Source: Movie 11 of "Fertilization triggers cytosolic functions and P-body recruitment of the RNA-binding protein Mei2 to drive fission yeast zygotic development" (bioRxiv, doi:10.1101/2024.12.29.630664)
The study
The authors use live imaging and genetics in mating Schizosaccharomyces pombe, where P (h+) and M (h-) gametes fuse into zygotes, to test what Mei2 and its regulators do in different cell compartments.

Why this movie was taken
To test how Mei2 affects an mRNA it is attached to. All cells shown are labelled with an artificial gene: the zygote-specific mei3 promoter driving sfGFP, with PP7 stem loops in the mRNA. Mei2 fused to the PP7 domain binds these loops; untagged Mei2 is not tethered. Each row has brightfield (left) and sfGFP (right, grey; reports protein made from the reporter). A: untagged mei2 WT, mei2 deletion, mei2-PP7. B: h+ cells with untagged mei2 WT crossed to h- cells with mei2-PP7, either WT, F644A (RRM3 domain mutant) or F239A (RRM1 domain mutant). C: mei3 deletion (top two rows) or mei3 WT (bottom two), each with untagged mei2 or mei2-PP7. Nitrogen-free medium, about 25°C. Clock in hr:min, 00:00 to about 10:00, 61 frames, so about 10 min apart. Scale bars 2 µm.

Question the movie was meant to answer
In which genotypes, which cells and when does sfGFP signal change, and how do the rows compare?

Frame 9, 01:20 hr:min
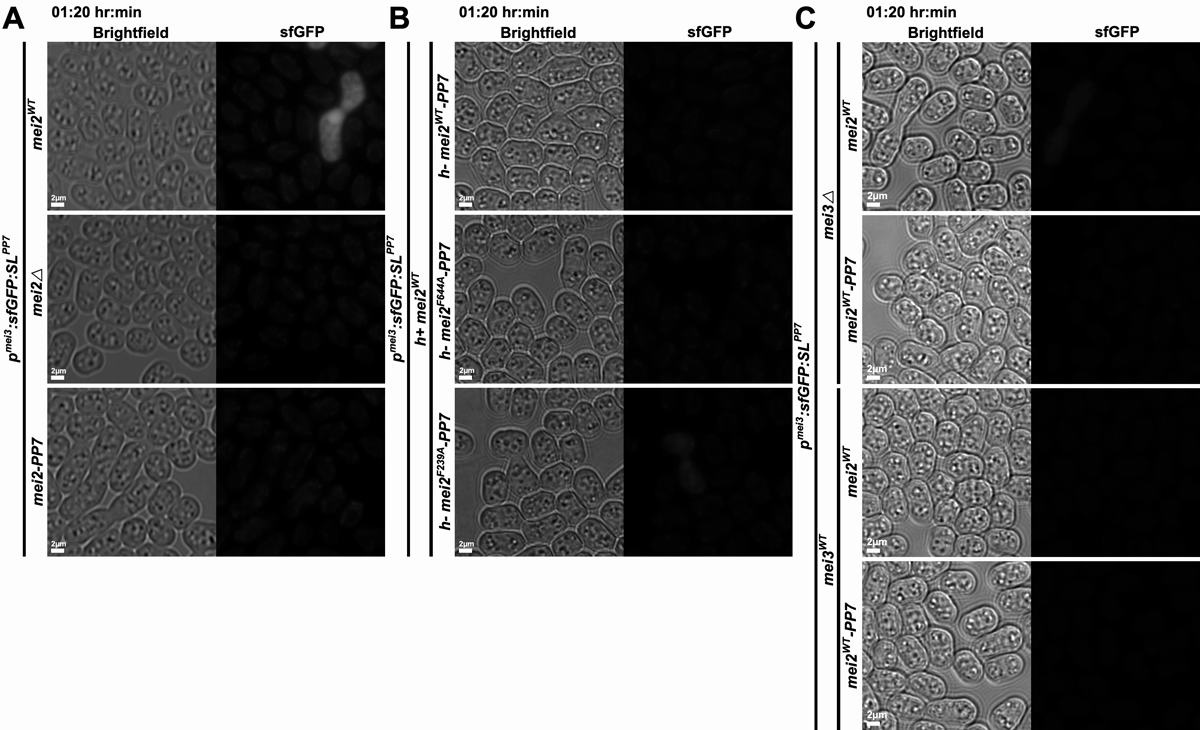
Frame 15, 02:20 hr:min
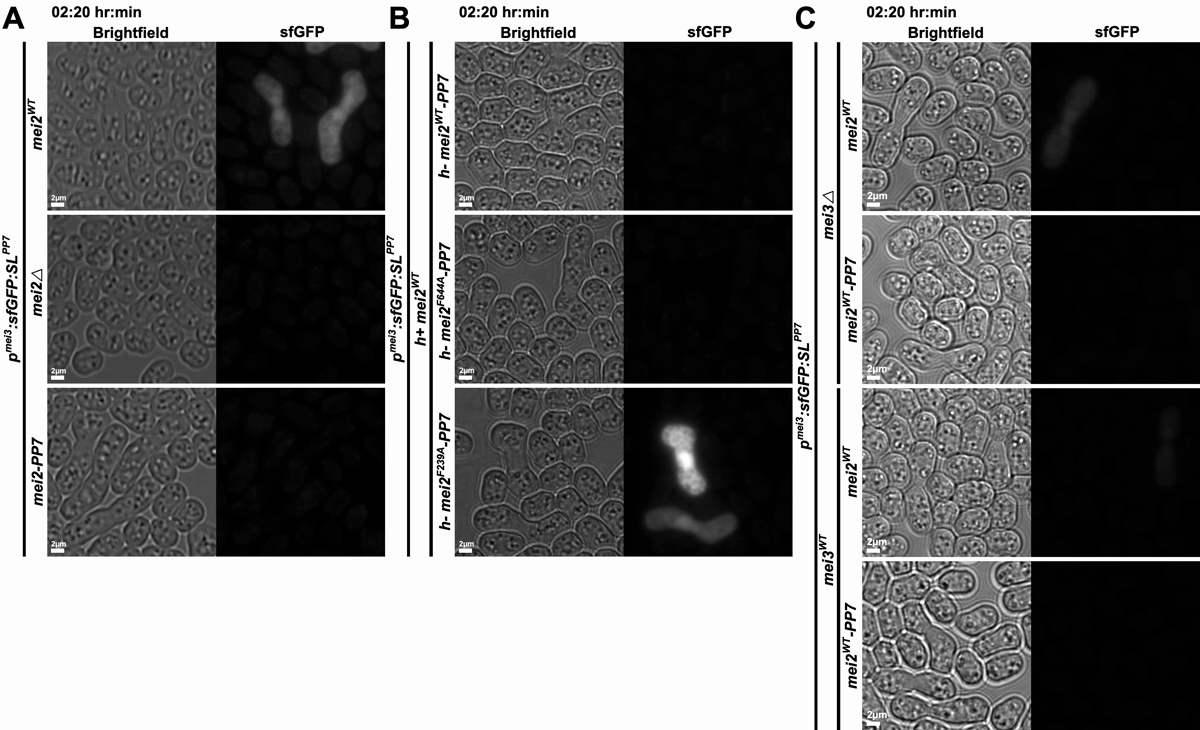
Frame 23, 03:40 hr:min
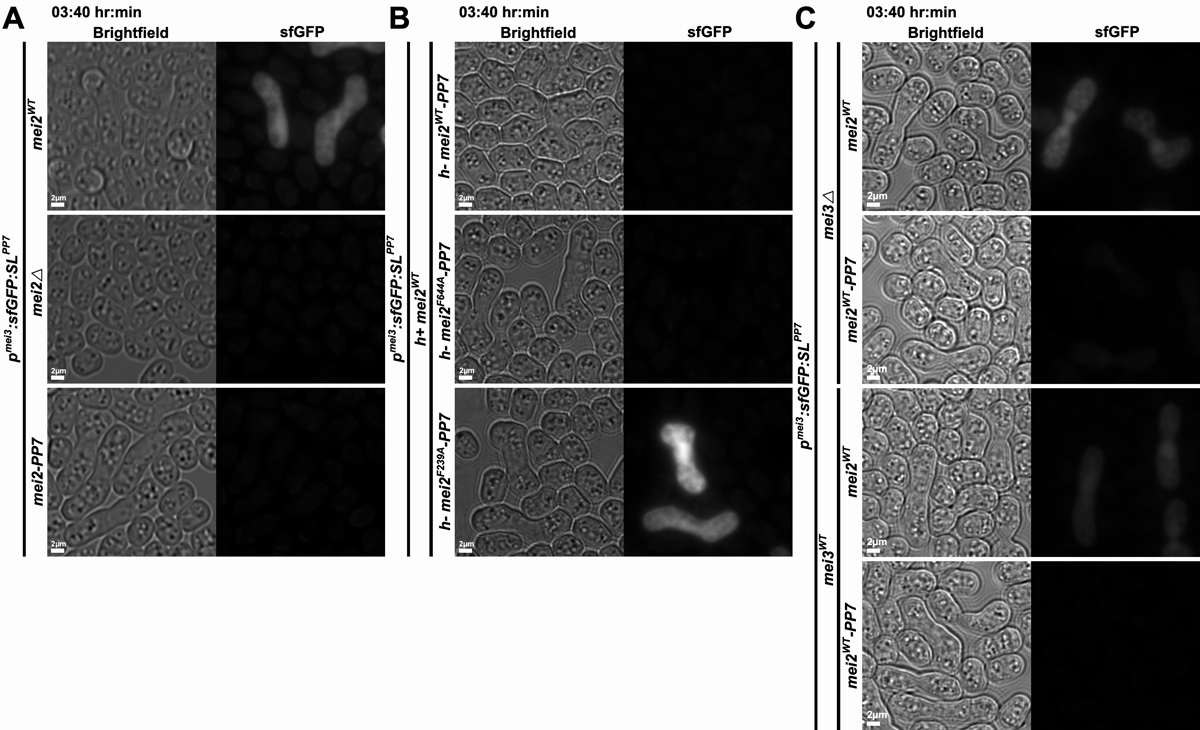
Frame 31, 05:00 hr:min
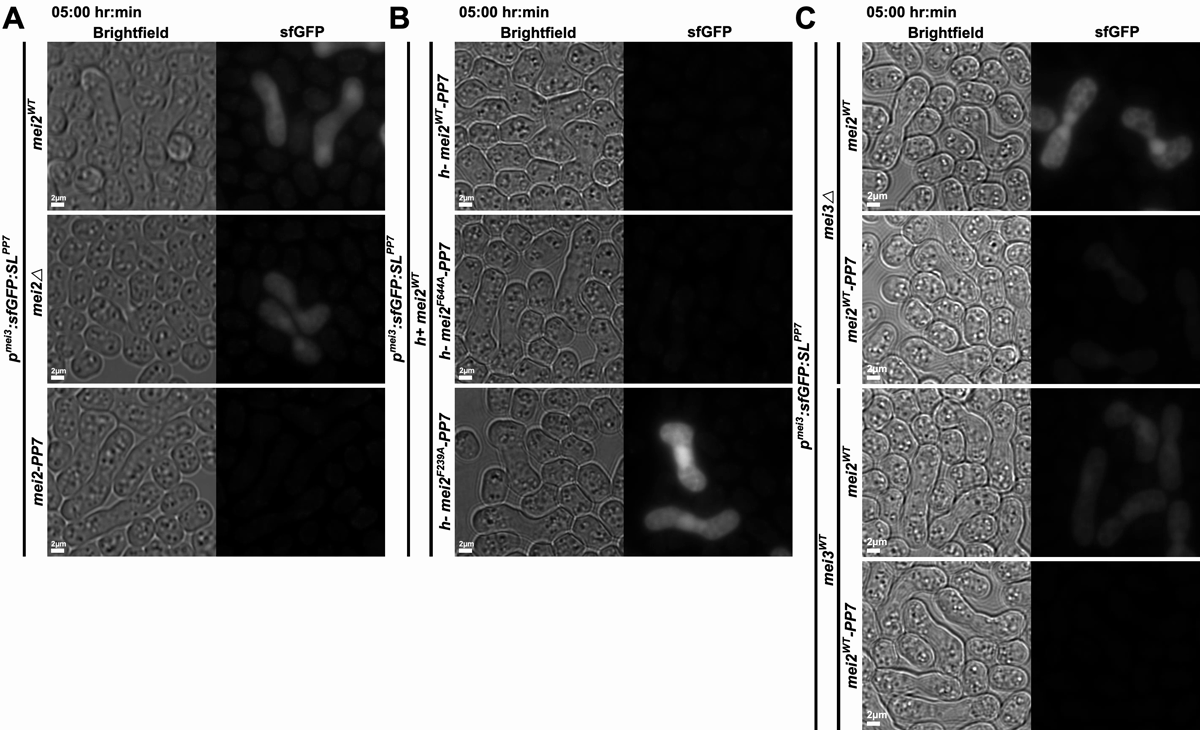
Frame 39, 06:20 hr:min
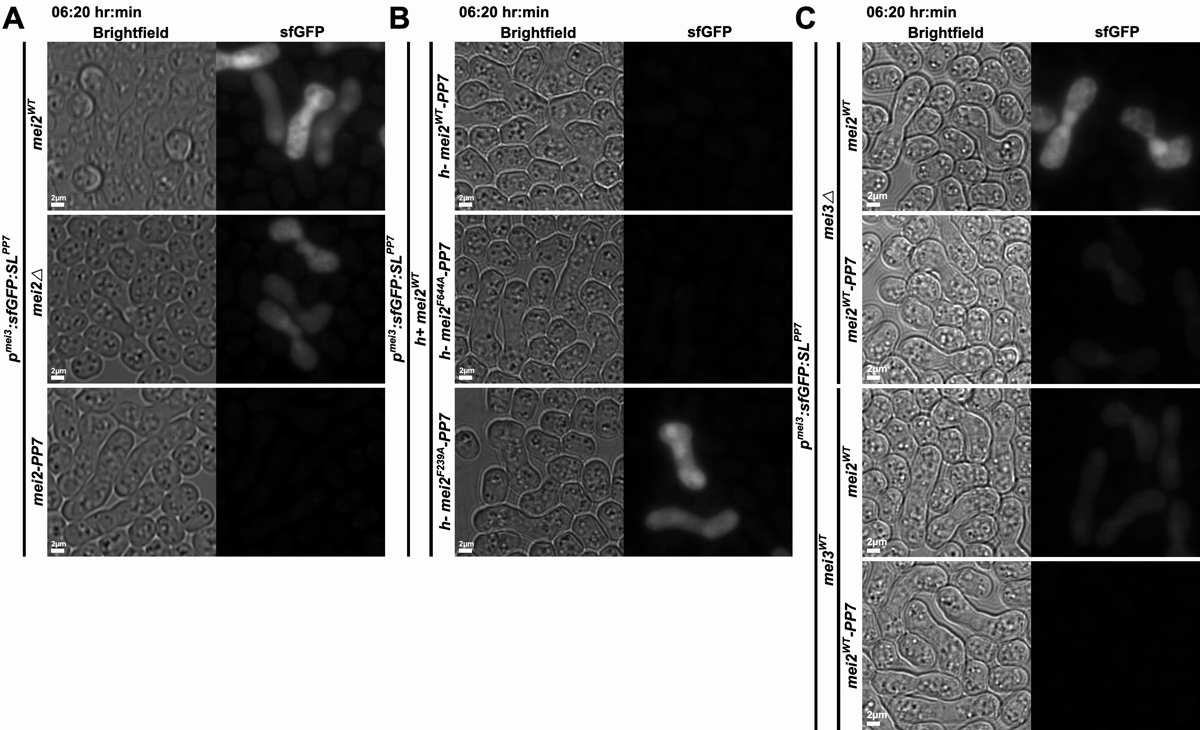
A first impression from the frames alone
Tethered Mei2 silences the reporter with no initial pulse, so repression seems ready at fusion. Frames: fused pairs in these rows stay at background from the first frames in which fusion is visible, with no transient rise in the sampled frames, although untagged zygotes become clearly labelled within 10 to 20 minutes. Known: mei3 and the reporter share a promoter, and Mei3 is thought to be needed to free Mei2 from Pat1. Inference: if repression had to wait for new Mei3, some sfGFP should be made first and, being stable, persist. Its absence suggests that Mei2 brought in by gametes can already repress the bound mRNA. The mei3 deletion tethered row, faint but well below its untagged counterpart, supports this. sfGFP maturation and 10 min sampling limit the argument.

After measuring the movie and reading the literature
Tethered Mei2 silences reporter, with small leaks
A yeast reporter mRNA tied to the regulator Mei2 makes almost no protein after mating, but raised contrast shows a faint rise at fusion in five of six measured zygotes where only one mate supplied the tethering Mei2, so the claim of no early pulse holds only in part.

What could not be tested comes first. The movie has no fusion marker, raw intensities, reciprocal cross, or Mei2-PP7 made only after fusion. Whether gamete-supplied Mei2 does the silencing is therefore an inference.

Mei2 is an RNA-binding protein present in fission yeast gametes and restrained by Pat1 until Mei3, made after fusion, inhibits Pat1. The first reader argued that tethered zygotes show no early sfGFP pulse, so gamete Mei2 must already be able to silence bound mRNA.

Strong silencing is real. The claim of no pulse is only partly right. Where only the h- mate carries Mei2-PP7 (panel B), 5 of 6 measured zygotes brighten at fusion by about 2-6 grey levels over 20-40 min: 2 of 2 with wild-type and 3 of 4 with F644A. This is 1.5-4% of a bright F239A zygote, 6-15% of a dim one. Gametes stay flat. Fading afterwards is incomplete in some. Where both mates are tethered, 0 of 3 zygotes in A row 3 rise clearly, but two other boxes rise by 1.0-1.5 before falling, so a pulse of about 2% is not excluded. C row 4 (0 of 2) is shown in two or three grey levels and cannot decide. The contrast between one-sided and two-sided tethering is thus suggestive only.

Better evidence for readiness is the mei3 deletion. Two of two tethered zygotes gain 6-9 units in 100 min against 30-53 in two untagged ones, and the published n=15 average agrees. Most repression therefore does not need Mei3. Against full readiness, the ratio at 20 min is 17-41%, and signal keeps rising without Mei3.

The paper already states that repression does not require Mei3 and plots flat fusion-aligned traces. Its heterothallic plot contains a barely visible rise that the text read does not mention. PMC7815208 had reported Mei2 activity in zygotes without Mei3.

Mechanism is untested here. Fig S8C plots the tethered reporter as nuclear-enriched (about 1.4 against 0.3, p=0.0002), while its legend calls the two comparable. F239A loses both silencing and enrichment. Cytosolic foci are equal in number, so retention alone is not enough, but it may contribute.

Overall: largely in the source paper, with a small correction covering six measured zygotes in one movie.

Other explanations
1. Nuclear retention as a substantial contributor (about 40%). For: Fig S8C nuclear/cytosolic ratio about 1.4 in WT-PP7 and 1.3 in F644A-PP7, against 0.3 untagged (p=0.0002, p=0.0003) and about 0.25 in F239A-PP7; silencing and retention go together, though the legend calls WT-PP7 comparable with untagged. Against: cytosolic foci about 32 against 34 (p=0.43), so it cannot explain zero protein alone.
2. Mei3 made at fusion frees Mei2 fast enough that no pulse is seen, as main cause (about 15%). For: the ramp without Mei3; 10 min sampling. Against: most repression survives mei3 deletion.
3. No reporter transcription in tethered zygotes (under 5%). Against: smFISH foci present.
4. The faint B rise is focus, movement or autofluorescence (about 20%). For: random-box steps reach 4.3 in A row 3 against 5.7-5.8 in B; frame 33 defocus. Against: both lobes of B1 Z1 rise, events fall at separate times, gametes are flat, Z3 does not rise.
5. A true gap before repression is switched on (about 20%). For: the B rise stops and declines. Against: its rise time (20-40 min) overlaps that of untethered zygotes (30-50 min), so no shorter burst is shown.

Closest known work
Nearest: source preprint 10.1101/2024.12.29.630664 (opened). Same data, same Mei3-independent repression, fusion-aligned traces. Left as new: only that a few-percent rise at fusion is visible in single one-sided tethered zygotes, which Fig 7G already plots as an average.
PMC7815208 (opened, passages): Mei2 prevents zygote mating and lysis without Mei3; differs in having no tethered reporter in the passages read.
PMC6307823 (opened, passages): Scd6 tethered to GFP mRNA represses it through Dhh1 in budding yeast; different protein, not at fertilization.
PMC6170507, PMC7859202 (not opened, abstracts only): Mei2 RNA targets and mamRNA.

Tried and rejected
Measurements against my reading:
- A row 3 boxes 'topL' and 'diag2' rise by 1.0-1.5 at frames 9-13, and Fig 7E has a small WT-PP7 hump, so 'no pulse when both mates are tethered' is not established.
- One of four F644A zygotes (B2 Z3) has no rise.
- Fading is incomplete: B1 Z2 and Z3 end near 4.0 against about 2.2 before.
- Other faintly brighter cells in B1 at frames 11-15 were not measured, so B counts are of measured zygotes only.
- Random-box steps do not separate A3 from B well.
- mei3-deletion ratio is highest early (17-41% at 20 min).

Rejected: C row 4 as proof of no pulse (2-3 grey levels). Automatic onset for C rows (wrong late steps, defocus), replaced by a threshold; C3 left zygote at +50 min discarded because frames near 25 are defocused. A shorter burst in B than in untethered zygotes: not supported. Mei3 timing in Movie 1 was only viewed, not measured.

